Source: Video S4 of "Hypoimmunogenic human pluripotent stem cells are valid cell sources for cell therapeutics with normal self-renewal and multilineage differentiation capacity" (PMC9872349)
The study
The authors take human embryonic stem cells (line WA09/H9) engineered in three ways to alter their HLA class I molecules, and compare them with unmodified cells in self-renewal and in differentiation into neurons, cardiomyocytes and hepatocytes.

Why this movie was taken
It is one of four matching movies of cultures put through cardiac differentiation (CHIR99021, then IWP2, in RPMI/B27 medium), one per cell line. This one is the B2Mm/sHLAG line: B2M is knocked out by inserting a membrane-bound β2m-HLA-G1 fusion at both copies, and a secreted β2m-HLA-G5 fusion is also expressed. Single panel, transmitted light, live culture, no fluorescent marker or stain. The day of differentiation filmed, the frame interval and the scale are not stated for this movie; 24 frames, no clock or scale bar visible in the frames. The paper does not identify individual structures in the field.

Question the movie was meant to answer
Do cells from this line show spontaneous contractile movement after cardiac differentiation, and if so, where in the field and in what pattern?

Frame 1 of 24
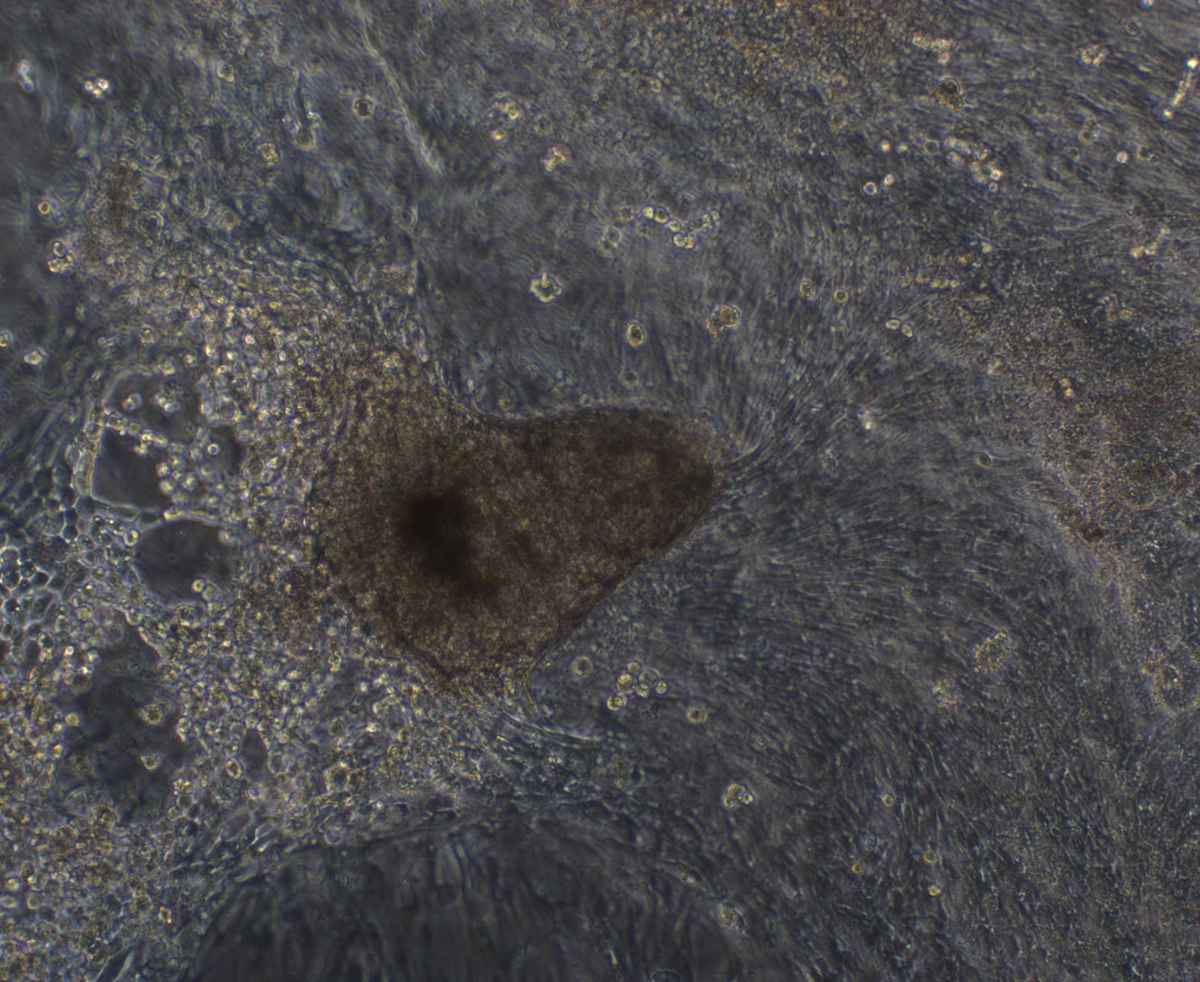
This culture is a mixed sheet grown from B2Mm/sHLAG embryonic stem cells. CHIR99021 first activated Wnt signalling to push them toward mesoderm, then IWP2 blocked Wnt ligand secretion to favour cardiac fate. In cardiomyocytes generally, an action potential opens L-type calcium channels, the sarcoplasmic reticulum releases more calcium, and sarcomeres shorten; immature cells can fire spontaneously, and gap junctions spread the beat so that a cluster contracts together. The edited HLA class I molecules have no direct role in that cycle, so the test is whether the line still builds the machinery, with movement as the readout.

The cells have organised unevenly. A thick, opaque, multilayered mass sits at the centre, and elongated cells fan from its tapered end into an aligned sheet, which suggests tension across that junction. On its opposite side lies a looser population of bright, rounded cells, with cell-free gaps bridged by thin cords and a patch of polygonal, epithelial-like cells beyond. Scattered refractile cells are probably dying or detached. The mass could be a cardiac cluster, but without a marker its identity is a guess, as dense non-cardiac tissue can look similar. One frame cannot show beating or its phase; this is the reference position.

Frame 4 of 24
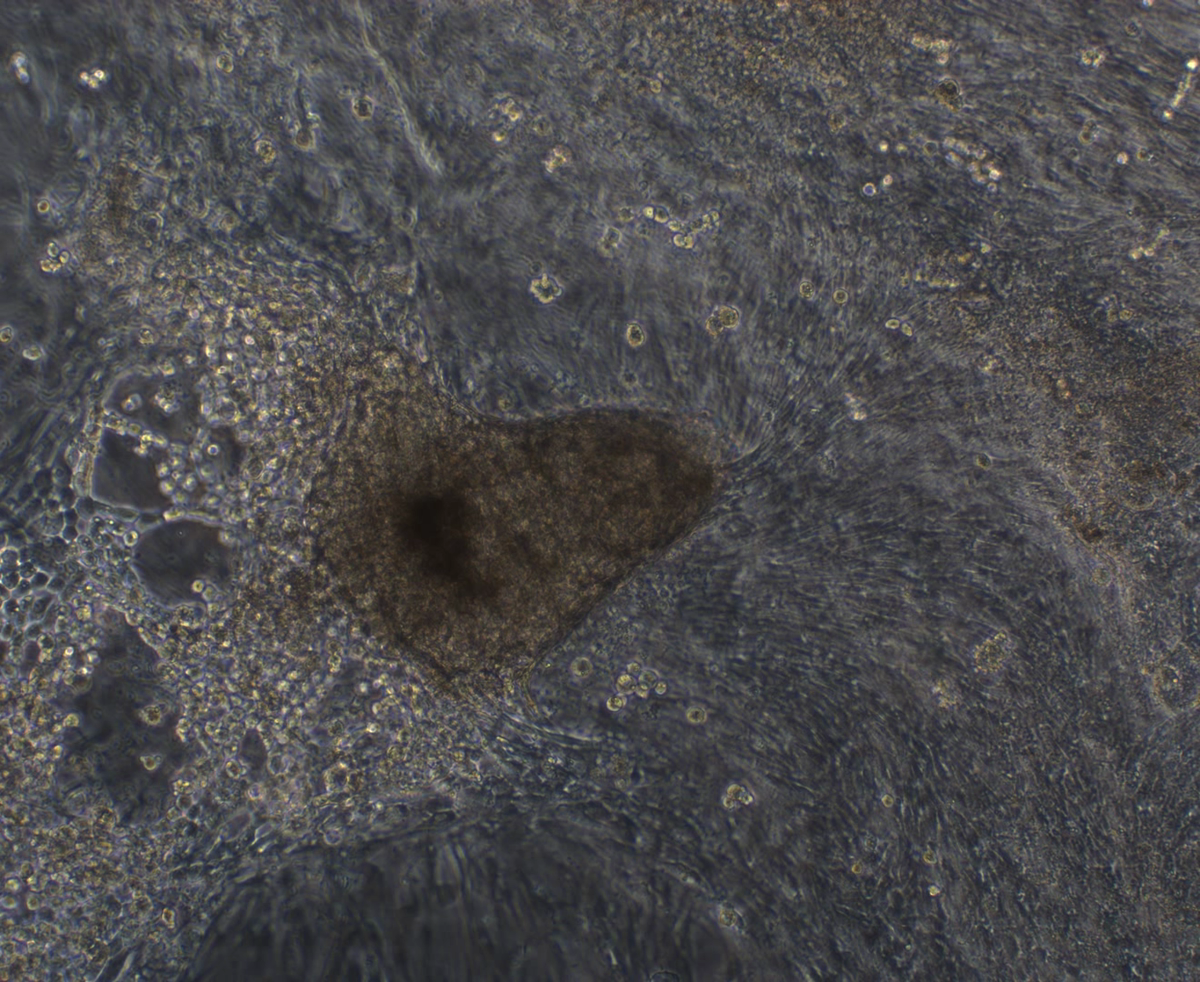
No contraction of the adherent tissue can be seen over these four frames. The dense mass keeps its outline, and its tapered tip and the elongated cells fanning from it hold their places, so the proposed tension across that junction is neither released nor visibly increased.

The clear movement belongs to loose, refractile cells. One just beyond the tapered tip slides a short way in one direction, frame after frame, past neighbours that stay put, and a few rounded cells on the far side of the field shift in a broadly similar direction. Cells that are dead or weakly attached probably drift like this in slowly moving medium. A beat should instead pull neighbouring cells together and then let them recoil, so this steady drift is not evidence of cardiomyocyte activity, although a weak pull on the cell near the tip cannot be excluded.

The stillness may be the rest between beats, or this tissue may not beat; with the frame interval unknown, a fast twitch could also be missed.

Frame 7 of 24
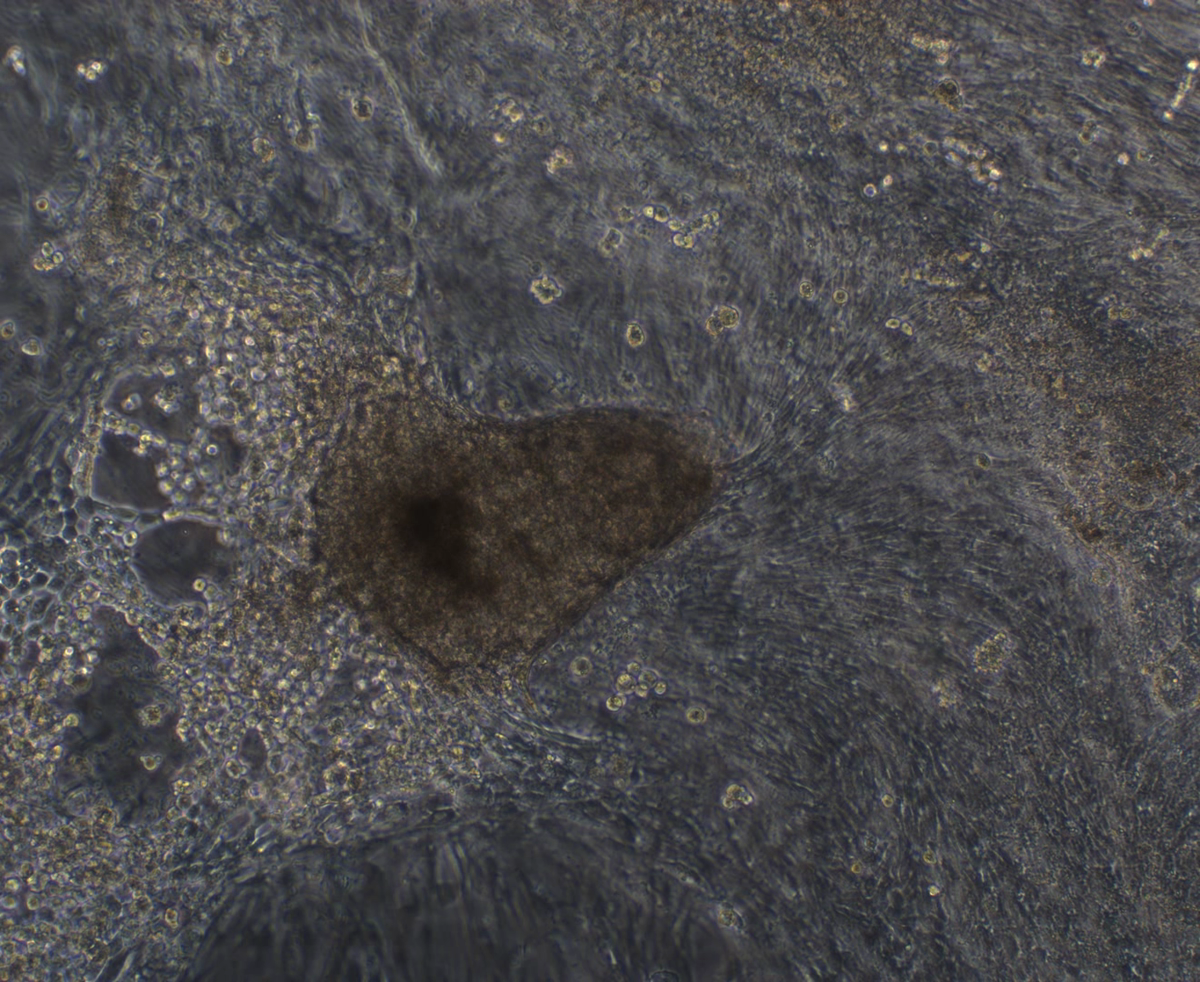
The dense mass contracts for the first time, abruptly, between frames 6 and 7. Its upper shoulder and lower margin draw toward each other, closing the broad end by about 3%, while the dark core slides slightly toward the loose-cell flank. That flank darkens and its border sharpens. Shortening cells inside a thick cluster would do this by bunching the tissue and scattering more light. Opposite margins converging within one frame step suits electrically coupled cells firing together better than slow migration.

The strands at the lower pole are pulled toward the mass, and the loose cells and gap rims beside the flank shift a little with it, so some strain reaches the neighbours. The tapered tip and the distant sheet hold still, which argues against a focus or stage shift. At frame 5 the same margins had moved inward far more faintly and were back at frame 6, perhaps the edge of a beat that fell mostly between frames.

No release has been seen yet, and a cardiac beat should relax and repeat in the same place. The refractile cell beyond the tip keeps drifting at its own steady pace.

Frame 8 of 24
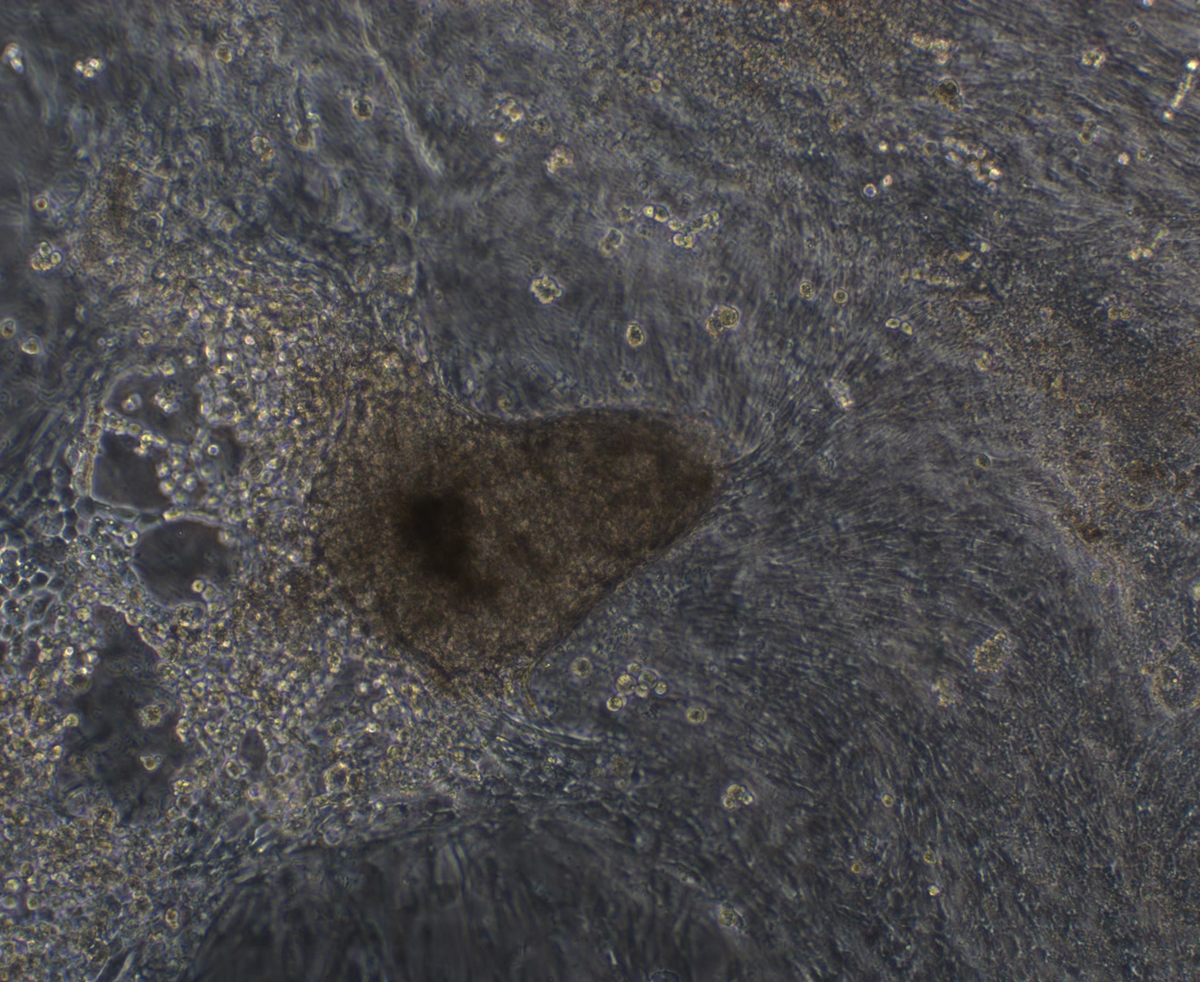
The dense mass relaxes fully within one frame step, supplying the recoil that a beat requires. The upper shoulder and lower margin move back outward, the core returns, and the flank brightens as granular texture shows through again. By frame 8 the broad end has the shape it held at frame 6. In cardiomyocytes, calcium pumped back into the sarcoplasmic reticulum lets crossbridges detach, and the bunched tissue would then spread and pass more light.

The lower-pole strands and the cells around the nearby gaps return with it, so the contraction had tugged them and the strain was elastic. This return to the starting shape makes spontaneous contraction the best explanation and slow reshaping unlikely. The shortened state lasted for only one sampled frame, so its true duration and peak are unknown.

One shortening and release does not make a rhythm; repetition at the same place would. The refractile cell beyond the tip shows no such recoil and keeps drifting.

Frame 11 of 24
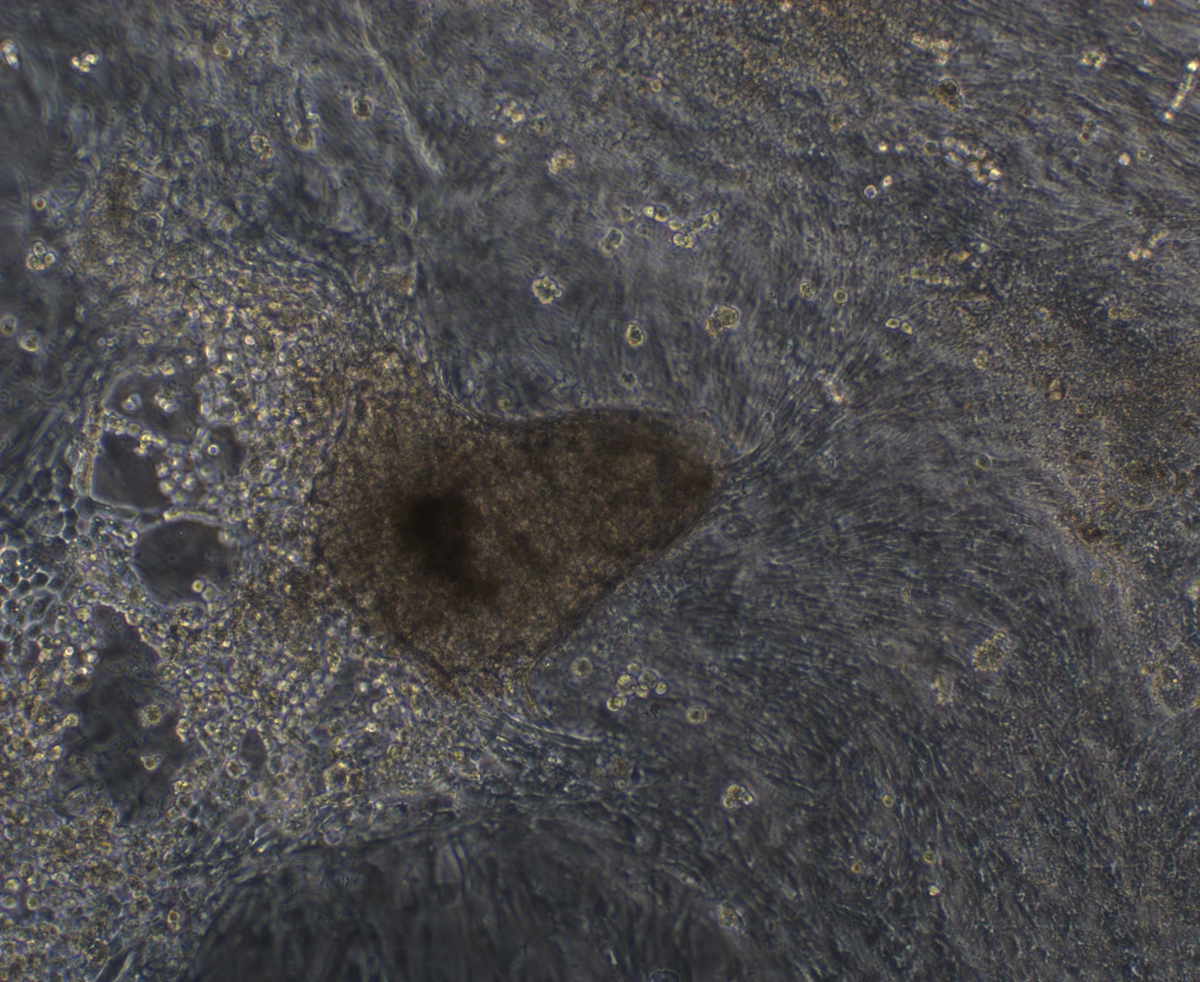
The dense mass contracts a second time, weakly, at frame 10. At frame 9 it is at rest. At frame 10 the core slides toward the loose-cell flank and the upper shoulder and lower margin again draw inward, with about half the overall displacement of frame 7. By frame 11 almost all of it has been released, leaving a trace of the same inward shift that probably marks the end of relaxation. Recurrence in the same region, with recoil, is what electrically coupled cardiomyocytes would give and passive reshaping would not.

The movement is distributed differently this time. The core shifts about as far as at frame 7, but the margins move much less and the cells around the gaps stay still. The frame may have caught another phase of a similar beat, or fewer cells may have been recruited; one frame cannot separate these.

The tapered tip and surrounding sheet hold their places. Isolated refractile cells and small clumps keep creeping without recoil, as expected for weakly attached or dying cells carried by the medium.

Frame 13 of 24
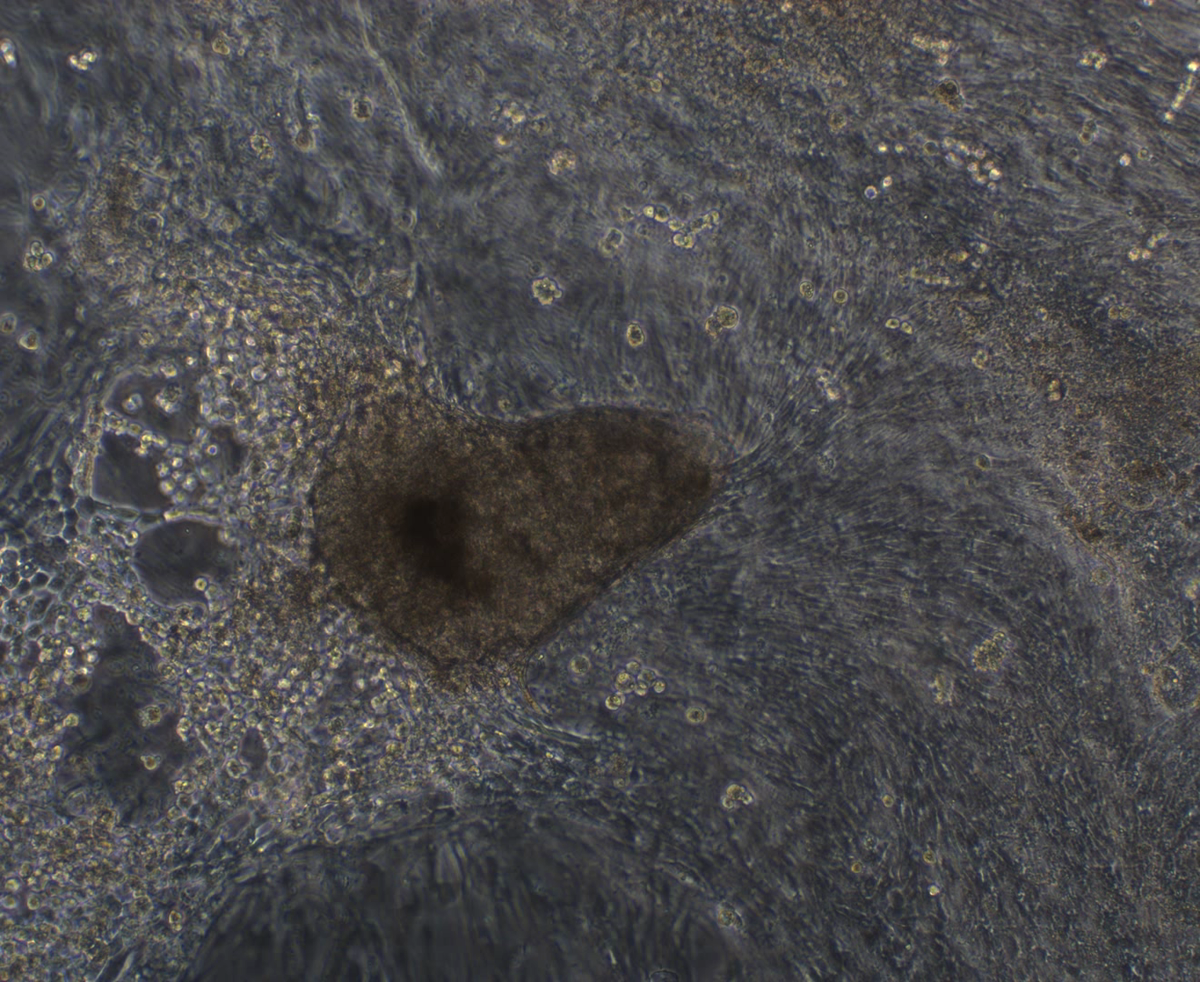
The dense mass contracts again at frame 13, the third time and the most strongly so far. It is at rest at frame 12. One frame later the upper shoulder and lower margin have drawn together, narrowing the broad end by about 4%, and the dark core has slid toward the loose-cell flank. That flank has a sharp, dark border, and the whole broad end darkens by several per cent, as expected if shortening cells thicken the cluster and scatter more light.

These parts move together within one frame step, which suits cells coupled electrically, probably through gap junctions. The strands at the lower pole are hauled toward the mass almost as far as its margin, and the sheet beside the upper shoulder is drawn in more gently. The cells around the gaps shift only slightly and the tapered tip hardly at all, so force is passed on mainly at the attached margins of the broad end.

Contractions at frames 7, 10 and 13 recur in one region, which strongly supports spontaneous beating. The even spacing could still be an accident of sparse sampling. Relaxation of this one is not yet visible.

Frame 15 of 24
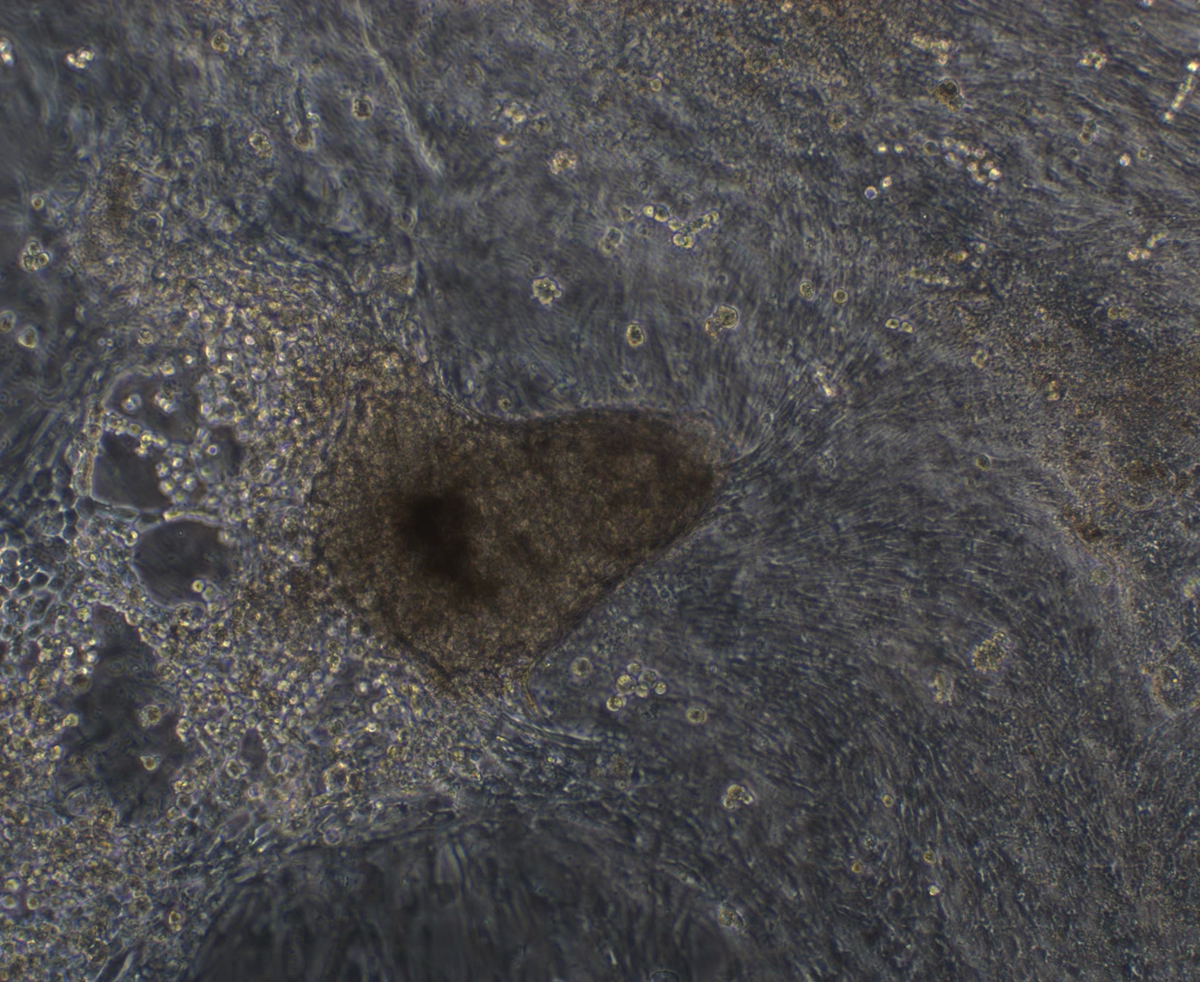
The dense mass relaxes, completing its third contraction. It is still shortened at frame 14, almost exactly as at frame 13. By frame 15 the upper shoulder and lower margin have moved back out, the core has returned, and the broad end has brightened to its resting level. The sharp border on the loose-cell flank gives way to granular texture. Calcium reuptake by the sarcoplasmic reticulum would let crossbridges detach, and elastic tissue would then restore the shape.

Relaxation is essentially complete. The dark crease along the lower loose-cell margin is also present at rest before the contraction, so it is a standing fold and does not mark tissue that stayed shortened.

This shortened state spans two frames, whereas those at frames 7 and 10 each occupied one. A longer beat could do this, and so could two separate beats each caught near its peak, because the frame interval is unknown. Three shorten-and-release cycles in the same region make spontaneous cardiomyocyte beating the best explanation, though the cells carry no marker. The tapered tip again barely takes part.

